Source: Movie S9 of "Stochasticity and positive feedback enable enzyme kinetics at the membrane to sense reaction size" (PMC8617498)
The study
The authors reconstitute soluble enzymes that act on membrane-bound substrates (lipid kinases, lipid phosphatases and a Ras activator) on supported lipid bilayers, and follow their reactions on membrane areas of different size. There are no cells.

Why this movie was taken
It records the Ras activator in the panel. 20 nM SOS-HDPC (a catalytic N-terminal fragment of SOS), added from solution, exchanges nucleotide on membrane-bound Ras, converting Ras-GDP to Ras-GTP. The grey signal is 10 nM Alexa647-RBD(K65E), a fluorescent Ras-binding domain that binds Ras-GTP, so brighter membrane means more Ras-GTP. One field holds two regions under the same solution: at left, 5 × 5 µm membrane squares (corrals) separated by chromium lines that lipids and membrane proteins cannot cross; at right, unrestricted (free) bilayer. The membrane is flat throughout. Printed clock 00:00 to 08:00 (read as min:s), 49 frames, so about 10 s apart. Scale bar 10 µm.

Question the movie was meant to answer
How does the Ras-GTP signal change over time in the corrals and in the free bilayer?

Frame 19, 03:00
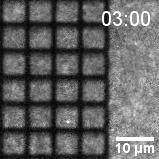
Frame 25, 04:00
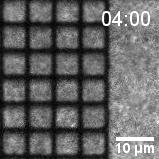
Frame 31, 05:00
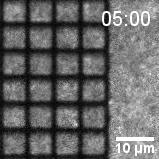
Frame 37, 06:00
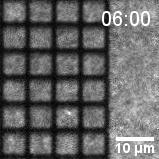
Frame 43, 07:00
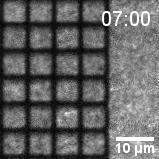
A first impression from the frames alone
Slow, long-lived RBD-bright spot confined to one early-leading corral, sometimes doubled. Frames: one bright spot, at times two (for example 03:30, 03:50 and 07:00), recurs within this corral to 08:00, changing place by about a micrometre or two between frames and never appearing across the chromium. Established: single Ras would cross the corral within seconds. Inference: probably a large slow aggregate or membrane-attached particle that carries RBD. A cluster of SOS, Ras and RBD that seeded the early start is possible but speculative. Doubling could be two particles, or splitting and merging.

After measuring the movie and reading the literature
Slow bright sensor particle trapped in one square
One bright speck of the fluorescent sensor wanders slowly inside a single membrane square for about five minutes; it becomes visible only after that square has mostly reacted, and a similar speck in a sister movie is there before the reaction, so it is probably a clump that carries sensor and not the seed of the reaction.

What cannot be tested comes first. Only the Ras-binding sensor was imaged, every 10 s, with no lipid or SOS channel and no control without Ras, so what the spot is made of is inference.

The spot itself is real. In one square of 24, a compact peak stands above 40 grey levels in 28 of 34 frames; no other square has more than three such frames. A simpler, edge-trimmed test is less generous: it beats all other squares in 20 of 32 frames, so the spot is intermittent or often near the wall. Its width is 0.33 um and it holds about 2% of the square's light, without trend over time. Its positions form a connected path: mean squared displacement over 10 s is 1.6 um2, against 6.9 in shuffled order, rising to the limit set by a 5 um box. That is about 0.04 um2/s, far slower than lipid-anchored Ras on a fluid bilayer (established knowledge). A convincing second spot occurs in only four frames, so splitting and merging are not shown.

Did it seed its square? The square is second of 24 to reach half its plateau, at frame 10.2, but the spot is first seen at frames 16-18. Spots with its later brightness, or brightness scaled to Ras-GTP, are unlikely to have been missed throughout frames 10-15, although any single frame is weak evidence (per-frame chance 0.06-0.36 for the scaled case). Weak peaks rank high in frames 7, 8 and 10, and a dim precursor before frame 8 would be invisible. Seeding is therefore unlikely, not excluded.

Sister movie S10, with the same sensor and another SOS fragment, has one comparable particle. It is present at frame 1 and in 44 of the first 45 frames, moves at a similar rate, stays in its square, and then sticks near frame 60. Its peak rises from about 30 to 42 while bulk signal rises from 6 to 57, so most of its light does not follow Ras-GTP. Its square is not early (one case). A second particle appears in free bilayer at frame 22. S8 and S7, with other sensors and enzymes, have no persistent spot, which does not single out any one component.

The likeliest account, about 75%, is a clump or scrap carrying sensor on the membrane. Against it, the S9 object appears late, which also fits a late Ras-GTP cluster (about 10%).

The passages and the SOS figures read do not mention it. The nearest opened paper tracks single SOS held in corrals (PMC5414354). I score it as an ordinary assay contaminant.

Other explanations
(1) SOS/Ras/RBD cluster seeding the early start: about 5%. For: 2nd of 24 in half-time (chance ~8%); in frames 7-10 its weak peak ranks 2, 1, 5 and 1 of 23, which may only reflect a brighter corral; a signal-proportional spot is undetectable in frames 2-6 and mostly so in frame 8. Against: in frames 10-15 a spot with the later amplitudes scaled to Ras-GTP is unlikely (per-frame chance of the observed value 0.36, 0.06, 0.19, 0.10, 0.10, 0.06; joint 2e-6 only if frames are independent, which they are not fully; constant brightness 1e-9); other leaders have no spot; the single S10 particle corral is not early (half frame 72, range 71-75, n = 1). (2) Ras-GTP/RBD cluster forming late: about 10%. For: late onset. Against: 1 of 24 corrals, no growth, S10 particle before product. (3) Unfused vesicle or lipid scrap bearing Ras: about 8%. S10 column 4, row 4 has a fixed bright place with excess rising from 3 to ~60 with Ras-GTP, a possible membrane defect; it is fixed and so differs. (4) Noise, compression or drift: <2%.

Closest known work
PMC5414354 (opened, passages) is nearest: single SOS molecules including SOSHDPC on Ras bilayers, two mobility classes, slowed on PIP2, held in corrals and active for many minutes. Same: slow, long-lived object in a chromium corral. Differs: SOS is labelled there, RBD here; a single SOS would not hold about 2% of a corral's RBD (inference). PMC10902389 (opened, passages): RAF1 RBDCRD drives KRAS4b nanoclusters, slow state 0.18 um2/s with sub-second lifetime. Differs: CRD present, KRAS4b, short-lived. PMC9181613 (opened, passages): RBD-K65E readout with EGFR:Grb2 condensates, absent here. PMC11480760: search result only, not opened. What is left as new: at most a minutes-long RBD-bright particle in one corral, n = 1, which needs no new biology. Labelled-protein clumps on bilayers are ordinary (established knowledge; I did not find a paper that shows this one).

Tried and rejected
Median subtraction in frames 1-11 gave false edge peaks; replaced by within-frame excess with injected spots. The first injection used amplitude 100 away from edges and overstated sensitivity; repeated with the whole range of fitted amplitudes, which weakens each single frame. First S10 puncta search returned nothing because clock text used up the peaks and borders were excluded; corrected. S8 detector failed once, rerun. Free-bilayer spots in S9 are only just above noise and form no track. S10 halo corral rejected as a repeat: fixed, follows Ras-GTP, though 4 of its first 45 frames also have a peak above 20. Splitting or merging rejected: too few two-peak frames.

